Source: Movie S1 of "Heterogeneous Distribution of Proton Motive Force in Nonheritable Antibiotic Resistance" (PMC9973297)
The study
The authors expose exponentially growing Escherichia coli to one antibiotic and then another, and examine the swimming behaviour, membrane potential, membrane integrity and regrowth of the treated cells. Flagellar rotation is powered by the proton motive force, so swimming is used as a readout of it.

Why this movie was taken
It is part of a live-dead assay of membrane integrity. Cells (main strain wild-type RP437; strain not restated for this movie) were given rifampicin for 30 min, then ampicillin (3 h in the standard protocol), washed into motility buffer and stained with two nucleic acid dyes: SYTO 9 (green) and propidium iodide (red, enters only cells with damaged membranes). This movie shows the green channel only, as a single panel; the red channel is a separate movie. Fluorescence microscopy, 20× objective, sCMOS camera; 100 frames. The methods give 0.05 frames per second, which may be a misprint for 0.05 s per frame, so real timing is unsure. No clock is printed. Scale bar 5 µm.

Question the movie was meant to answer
How do the cells visible in the green channel behave during the recording, in terms of movement or lack of it?

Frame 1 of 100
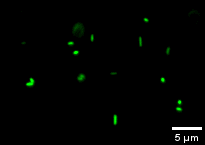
These E. coli cells remain as compact, DNA- and RNA-containing bodies after rifampicin and then ampicillin: about a dozen sharp SYTO 9-stained rods, roughly 1-2 µm long, with no filaments or obvious bulges. Normally, respiration pumps protons out across the inner membrane, and their return through the flagellar stators turns the motors, so swimming requires an energized, reasonably sealed membrane. Rifampicin blocks RNA polymerase, which stops new protein synthesis and growth. Ampicillin blocks peptidoglycan crosslinking and is known to lyse mainly growing cells, so growth arrest probably explains the intact rod shapes here.

SYTO 9 enters cells whether or not their membranes are intact, so its signal alone does not prove viability. Propidium iodide, which enters damaged cells, can also displace or quench SYTO 9 (PMC6474257); the dimmer rods may therefore be leaky, but could equally hold less nucleic acid or dye, or lie slightly out of focus. The near-round bright cells may be short or tilted on end. The large, faint discs are probably cells far above or below focus, although swollen cells cannot be excluded. The angled pair may be two touching or incompletely separated cells.

The recording asks whether these cells swim, jiggle or stay put; one frame cannot tell.

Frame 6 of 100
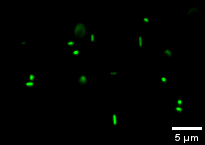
The cells are almost all held at the glass: most rods, dim and bright alike, keep their place and angle. A normal run at tens of µm per second would have carried a cell away at either possible frame rate, and no cell makes one.

A few cells are loose or held at one point. In the angled pair, the upper cell turns in one direction through roughly 130-140° while its partner stays fixed, so these are two separate cells rather than an unfinished division. Its centre follows an arc about 0.3 µm in radius around a point near one pole, as expected of a cell tethered to the glass. A tethered flagellum whose motor still draws on the proton motive force would do this. Every step has the same sense, which begins to favour a motor, but one partial sweep cannot exclude Brownian rotation.

A dimmer rod is much livelier than the rest: it moves about 0.75 µm away and back in steps of 0.3-0.5 µm, tipping nearly end-on and turning 30-70° per frame, and ends close to where it began. It is clearly unattached; whether it is driven or only diffusing is not yet clear. The smaller blurred disc resolves into two lobes that part and merge, favouring out-of-focus, reorienting cells over one swollen cell.

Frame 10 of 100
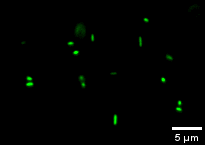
Rifampicin-then-ampicillin-treated cells still show no long run: most rods remain pinned, and the loose ones turn or drift over less than a body length. The upper cell of the angled pair keeps turning in its original sense, swinging its free end away from the vertical until it lies nearly parallel to its partner. Its body turns about 80°, mostly in the last two steps, and its centre follows the same circle as before. The rate is uneven, but every step since the start has gone the same way, roughly 230° in all. Random thermal turning would be expected to reverse now and then, so a tethered flagellar motor is becoming the better explanation.

The dimmer, unfocused rod shifts about 0.8 µm, in two steps of 0.4-0.5 µm, then almost stops while its axis keeps swinging. Such bursts are several times larger than the defocused disc's drift, but too brief to separate weak thrust from Brownian motion of a free cell. The two-lobed body lengthens and its lower lobe sharpens, so it is probably tilting through focus as two cells or one constricted pair.

The small, continuous movements fit about 0.05 s per frame; at 20 s, unattached cells should scatter farther. If so, this interval spans only 0.2 s.

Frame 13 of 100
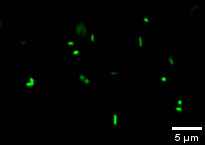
The upper cell of the angled pair now completes its first full turn, the clearest hint so far that a motor is working after both drugs. It turns through about 40-45° per step, always in the same sense, and its free end sweeps over its partner and emerges on the other side, so the partner does not block it. Because the cell's centre travels round the same 0.3 µm circle, in step with the body axis, the direction is clear even though the two poles look alike. If frames are 0.05 s apart, this is more than two turns per second, in the range of tethered E. coli driven by flagellar motors, which average about four (PMC6079164). Residual proton motive force is the likely source, although at 20 s per frame the path between frames would be unknown.

The dimmer rod behaves differently, flipping its tilt back and forth and then shifting about 0.6 µm in one step, which could be weak thrust or free Brownian motion. The two-lobed body swings its lower lobe sideways by roughly 35° while the lobes stay together; they may adhere, or be two cells lying close. All other cells remain firmly held.

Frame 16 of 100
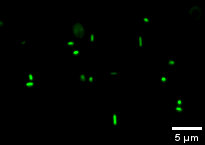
The upper cell of the angled pair keeps rotating as a tethered cell, which strengthens the case for motor drive. It turns about 50°, 65° and 45° in the same sense, its centre still circling about 0.3 µm from a pivot near one pole, and it has now made nearly one and a half turns without a reversal. A surface-tethered flagellum spun by residual proton motive force explains this well; Brownian pivoting on a loose attachment would be expected to go back and forth.

The lower lobe of the two-lobed body moves about 0.7 µm away, opening a clear gap, so the lobes are two separate cells. The departing cell also swings through a curve, but too briefly to assign a cause.

The dimmer rod wobbles and tips without travelling. The large defocused cell drifts about 0.4 µm, as free diffusion would allow in 0.15 s, further favouring 0.05 s frames. All other cells stay pinned.

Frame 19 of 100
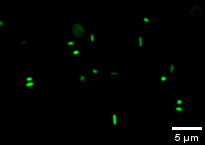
Two loose cells now travel farther than their surroundings jiggle, so slow swimming becomes likely in a few treated cells. The cell that separated from the two-lobed body moves another 1.4 µm or so, in fairly even steps of 0.4-0.6 µm along one course, while its long axis swings from side to side. Its former neighbour, equally free, moves only about 0.1 µm per frame, which is a useful measure of passive jiggling here. At 0.05 s per frame the traveller makes about 10 µm/s, and wobbling fits a body counter-rotating against its flagella.

The dimmer rod turns into the focal plane and shifts about 1 µm, faster with each step, so it no longer merely wobbles in place. The two head in nearly opposite directions, which argues against bulk flow, though both tracks are still short.

The upper cell of the angled pair nearly pauses for one step, then turns about 45° twice in its usual sense until parallel with its partner. It has now made about one and two-thirds turns; a brief pause is compatible with a motor under load. Most other cells remain pinned.

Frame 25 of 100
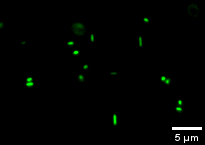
Two loose cells keep travelling along their earlier courses, so a few treated cells are very probably swimming weakly. The cell from the former two-lobed body advances about 1.7 µm, and the dimmer rod about 2.3 µm until it meets a pinned, rounded cell. Meanwhile the free cell left behind by the first traveller shifts less than 0.4 µm, so passive motion does not account for either track. At 0.05 s per frame, they average roughly 6-8 µm/s, below a normal run. Both slow midway and wobble strongly, so weak or poorly bundled flagella are plausible, as is drag near the glass. Previously assembled motors need no new protein synthesis, only proton motive force, so rifampicin would not directly stop them.

The upper cell of the angled pair turns another 85° in its usual sense, reaching nearly two full turns, then reverses through about 95° and starts forward again. E. coli motors normally switch between two directions, so a short reversal after so long a one-way rotation fits a motor, although a rebound on the tether is also possible. Most other cells remain pinned.

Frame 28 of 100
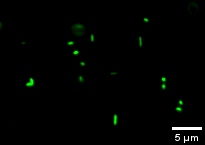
The mobile minority keeps moving among pinned cells. The dimmer rod does not stick to the rounded cell it met: it rolls past and clears it, covering about 1.1 µm in steps of roughly 0.3-0.5 µm. It curves around that neighbour and tips in and out of focus, so a glancing contact probably deflected it. At 0.05 s per frame this averages about 7-8 µm/s, similar to before, and continues the weak swimming proposed for it, powered by residual proton motive force.

The traveller from the two-lobed body nearly pauses, then speeds up to about 0.4 µm per step. Weak propulsion, a brief tumble or surface drag could each cause that.

The upper cell of the angled pair turns about 90° in its usual sense, fastest mid-sweep, with its free end passing across the fixed partner. After its brief reversal this resumes the earlier rotation, as a motor that switched and switched back would. Faint out-of-focus cells drift much less than the dimmer rod, so bulk flow remains unlikely.

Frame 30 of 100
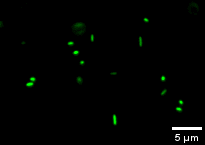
The dimmer rod keeps moving after its contact with the rounded cell, so that encounter neither captured nor stopped it. It advances about 1 µm in two even steps of roughly 0.5 µm, about 10 µm/s if frames are 0.05 s apart. Meanwhile it comes down from nearly end-on into the focal plane, and its axis swings about 60-70° from one tilt to the opposite one. Steady advance with a wobbling body suits weak flagellar propulsion on residual proton motive force, and continues a course too long and straight for diffusion.

The traveller from the two-lobed body does less: it moves about 0.3 µm, then almost stalls, so its propulsion, if that is what drives it, is interrupted.

The upper cell of the angled pair turns about 60° over both steps in its usual sense, ending nearly parallel to its partner. The rounded cell shifts slightly, and the long bright rod rocks a few degrees about its lower end, so some "pinned" cells are held by a single loose contact. Most others stay put.

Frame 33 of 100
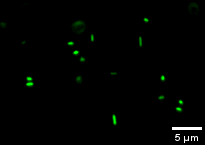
The upper cell of the angled pair makes a half-turn about its tethered pole, through about 60°, 70° and 55° in its usual direction, the strongest sign yet of rotary drive. Its centre follows a matching arc around the same pivot from one side to the other, so the pole ambiguity does not arise. At 0.05 s per frame this is about 3 turns per second, many times what thermal rotation would usually give, and it brings the total to more than two and a half net turns in one direction despite the earlier reversal. A flagellar motor running on residual proton motive force is now the best explanation.

The dimmer rod continues away from the rounded cell but slows, in steps of about 0.4, 0.4 and 0.2 µm, while its axis swings widely, as weak, interrupted propulsion would give. The traveller from the two-lobed body resumes moving, about 0.5 µm broadly onward from its earlier course, and blurs as it tips or leaves focus. Most others stay pinned.

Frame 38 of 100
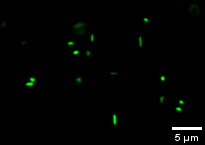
The upper cell of the angled pair interrupts its rotation only briefly. It turns about 50° forward, slips back about 35°, pauses for a frame, then sweeps about 140° in two steps with its free end passing over its partner. Its centre stays on the same circle, and the net gain is about 160°, bringing it to roughly three full turns. A motor that switches direction for a moment explains this better than thermal rocking, which would not keep winning in one direction.

The two free cells have traded roles. The traveller from the two-lobed body hesitates, then passes the pinned cell beside it and moves away, netting about 1.4 µm with a fastest step near 0.6 µm. The free cell it left behind shifts less than 0.2 µm in the same time, so passive jiggling is an unlikely cause and weak swimming a likely one. The two large defocused cells drift only about 0.3 µm the other way, so flow is not carrying it.

The dimmer rod nearly stalls, netting about 0.3 µm while it keeps reorienting and tipping, as in a tumble or plain Brownian motion. Most others stay pinned.

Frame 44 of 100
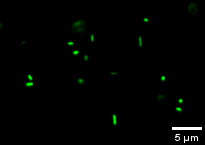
The upper cell of the angled pair makes its longest uninterrupted sweep of recent frames, about 195° in four steps of 40-60°, then pauses and turns back almost 50°. Its centre stays on the same circle, and it has gained about three and a half turns in one direction overall. Its free end has repeatedly crossed its partner, so the partner does not stop it; the turn-back more likely reflects a motor switching direction than a collision.

The free cells show how much of this motion is three-dimensional and stop-start. The dimmer rod below the rounded pinned cell is sharp at first, then broadens and dims into a faint ring while moving only a few tenths of a µm sideways. It has probably left the focal plane rather than lost dye, which supports reading the large faint discs as defocused cells, not swollen ones. The other free cell, beside the cluster of pinned rods, nearly stalls for three frames, then moves about 0.3-0.4 µm per step in one direction, three to four times the jiggle of its former neighbour, which suits weak swimming after a pause.

The long bright rod rocks slightly. The defocused cells drift about 0.3-0.4 µm, opposite to the free cell's course, arguing against flow as its cause. Most others stay pinned.

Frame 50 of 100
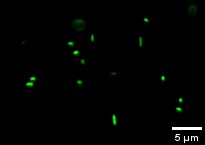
The upper cell of the angled pair now truly runs backward. It turns about 115° against its usual direction, fastest midway, and then settles nearly parallel to its partner. This is the longest reversal so far and stops well clear of its partner, so it is not a rebound between two stops. A wild-type flagellar motor that switched direction and then stalled would do this; sticking of the free end could explain the halt.

The freely moving cells slow down. The cell beside the pinned cluster takes steps of about 0.4, 0.2 and 0.2 µm, then barely moves for two frames before a final 0.2 µm step. Its net shift of about 0.9 µm is still about three times that of the loose cell beneath it, but adds little on its own. It keeps tipping while nearly stalled, so it is not stuck. The loose cell beneath it sharpens with about 0.3 µm of drift, probably moving into focus.

The cell that had become a faint ring fades below detection over two to three frames, which fits movement far out of focus better than lysis. Most others stay pinned, and defocused cells drift in opposing directions.

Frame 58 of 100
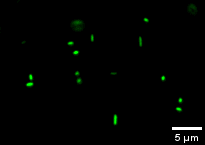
The free cell beside the pinned cluster resumes directed travel, so its near-stall was a pause and not the end of its movement. After a small initial shift the other way, it covers about 2.2 µm over seven frames, at a fairly even 0.3-0.4 µm per frame, passing from the cluster toward the loose cell below. At 0.05 s per frame that is about 6 µm/s, while its axis swings and its outline changes. The cell it approaches, equally free, reorients and blurs with only about 0.2 µm of drift, so neither shared current nor ordinary diffusion accounts for the traveller. Weak or poorly bundled flagella running on residual proton motive force fit best.

The upper cell of the angled pair turns about 90° in its usual direction again, at 20-25° per frame, then holds upright. This is less than half its earlier pace, as if the motor were weaker or the cell dragging on the glass. Its partner tilts by several degrees too, so it is not rigidly fixed. The long bright rod rocks about 10° around its lower end, suggesting one loose attachment. Most others stay pinned.

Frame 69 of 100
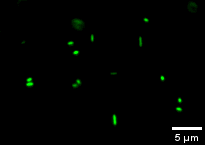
The two free cells meet without clearly sticking. The traveller closes on the lower one, and their signals merge, part, stack into a brighter compact spot, then part again in a new arrangement. The extra brightness suggests one cell lying over the other rather than a fusion or unfinished division. If the traveller passed over its neighbour, it netted about 2 µm in 11 frames, roughly 4 µm/s at 0.05 s per frame. That is about twice typical diffusion, so weak swimming remains possible. But identities are lost in the overlap, and a brief, loose adhesion with Brownian tumbling would look similar.

The upper cell of the angled pair holds upright for about seven frames, then swings nearly parallel to its partner within two and tilts again. Steady motor rotation would not pause like this; intermittent torque, transient sticking of the free end, or thermal rocking could. The long bright rod and rounded cell rock slightly on their attachments; most others stay pinned.

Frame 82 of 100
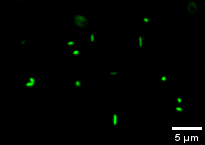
The two cells that met now separate, so any adhesion between them was brief. The dimmer one leaves its neighbour, covering about 0.7-1.1 µm in each successive two-frame interval. It then appears to hook back along a curve of the same sense as it fades and broadens. At 0.05 s per frame this is roughly 7-11 µm/s, while the neighbour stays within about 0.3 µm, so weak swimming on residual proton motive force is the likelier cause. The gradual fading fits a cell moving out of focus better than sudden loss of its nucleic acid. The defocused cells drift little, so flow is not carrying it.

The upper cell of the angled pair merely rocks beside its partner for about nine frames, then turns roughly 70° within two, its free end crossing over the partner, and continues past it to the far side in its usual direction. It rotates far less freely than in the first half of the recording. Intermittent torque or transient sticking to the partner or glass would explain such holding and release; thermal escape is also possible. The rounded cell and long rod rock slightly; most others stay pinned.

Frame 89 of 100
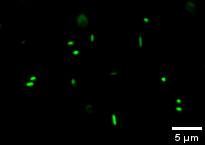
The remaining free cell now drifts no faster than diffusion would carry it. It nets about 0.8 µm in seven frames, in small steps along one heading, while it dims and lengthens, probably by tilting slightly out of focus. At 0.05 s per frame that is about 2 µm/s, so these steps do not by themselves require flagellar propulsion.

A faint, broad ring appears where nothing was visible and brightens over about four frames, so a cell is approaching focus from another depth. It may be the cell that faded after the encounter, which would support defocus over dye loss, but its identity was lost.

The upper cell of the angled pair turns about 75°, quickly at first, then settles nearly parallel to its partner with a clear gap. This continues the last swing's direction, completing roughly a half-turn; intermittent motor torque or thermal motion on a tether could both explain it. The long rod again tilts about its lower end. The defocused discs drift oppositely, and most other cells stay pinned.

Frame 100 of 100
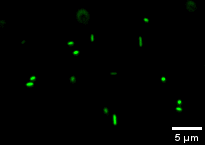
A free cell enters focus and travels among pinned neighbours, again supporting weak swimming in a small minority. The faint ring contracts into a brighter rod-like body, so it was a defocused cell rather than a swollen or lysed one. It nets about 2.8 µm in 11 frames, hesitating midway and then covering about 0.8 µm in each of the last two two-frame intervals toward the long rod. At 0.05 s per frame that is roughly 5 µm/s. The other free cell only shifts back and forth by under 0.5 µm while rounding and blurring, as diffusion would do, and a large defocused disc drifts in another direction, so flow is not the cause. Interrupted flagellar thrust from residual proton motive force fits best.

The upper cell of the angled pair, which earlier turned several times about its tether, has stopped: its angle varies by only a few degrees for the last ten frames. That is too still for a freely pivoting cell, so its free end has probably stuck; loss of motor torque could also contribute, but nothing here reports it.

The other close pair and the long rod rock or shift slightly. Overall, most stained cells stay pinned, a few rock, and very few travel; SYTO 9 alone cannot say which are intact.

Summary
*E. coli* swims when protons, pumped out by respiration, flow back through flagellar stators. Swimming therefore needs proton motive force, intact flagella and freedom from the glass. Rifampicin-induced growth arrest probably limited ampicillin lysis, as the SYTO 9-stained cells stay compact and none visibly lyses.

Frame-to-frame motion is small and continuous, favouring 0.05 s per frame (about 5 s in total). At 20 s, even the least mobile free cell would be far too still.

About nine cells hold position and angle throughout; the long rod, the rounded cell and one cell of the other close pair rock on attachments. In the angled pair, the upper cell rotates about a pivot near one pole, its centre on a circle of about 0.3 µm radius. It gains about three and a half turns in one direction by frame 43, with two short reversals, then reverses, slows, and is stuck by the last ten frames. The dimmer rod covers about 8 µm net by frame 33, then nearly stalls and leaves focus. A former member of the two-lobed body wanders along a 12 µm path in directed stretches and by frame 58 is back near its start. Its former neighbour only jiggles. Another cell enters focus and approaches the long rod in frames 89-100.

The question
Both non-motile and motile cells appear in the green channel. Most stay in place from frame 1 to frame 100, and a few rock. Two or three travel actively and one spins on a tether. None makes a fast, smooth run like a healthy swimmer. Frames 1, 33 and 100 show the pinned majority. Frames 16-33 show the strongest travel, by the dimmer rod: about 6 µm net, or 7 µm/s at 0.05 s per frame.

The movie answers how the cells behave clearly, but why only partly. Pinned cells cannot swim even with energized motors, so their stillness does not show lost proton motive force. SYTO 9 alone does not show intact membranes. In the companion propidium iodide movie, a different field, all seven visible cells stay within about 0.1 µm, so travel is seen only in the SYTO 9 channel. The timing is unsure, and so may be the scale: rods only about 0.5 µm wide are thin for *E. coli*, so true sizes and speeds may be larger.

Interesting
1. Some motors probably keep working after both drugs. In frames 16-33 the dimmer rod goes about 12 times farther than its passive neighbour's jiggling would carry it, and about four times farther than a random walk with its own step size, a comparison that needs no timing. I am fairly confident. Compare tracks with and without a protonophore, and with a motor-paralysed *motA* mutant.

2. The angled pair's upper cell is most likely a tethered cell driven by a flagellar motor. Nineteen of its first 20 steps go one way, at about 2-3 turns per second if frames are 0.05 s apart, in the range of tethered *E. coli* (PMC6079164). Its free end crosses its partner, so the partner does not block it, and the short reversals fit motor switching. Its later halt could be sticking or lost torque. Faster, longer imaging with a protonophore added would test this.

3. Some pinned rods stay dim and rod-shaped throughout, so drifting through focus is an unlikely cause. They might be leaky cells whose SYTO 9 is displaced or quenched by propidium iodide, or hold less nucleic acid or dye. Confidence is low. Matching both channels cell by cell, with single-dye controls, would test this.

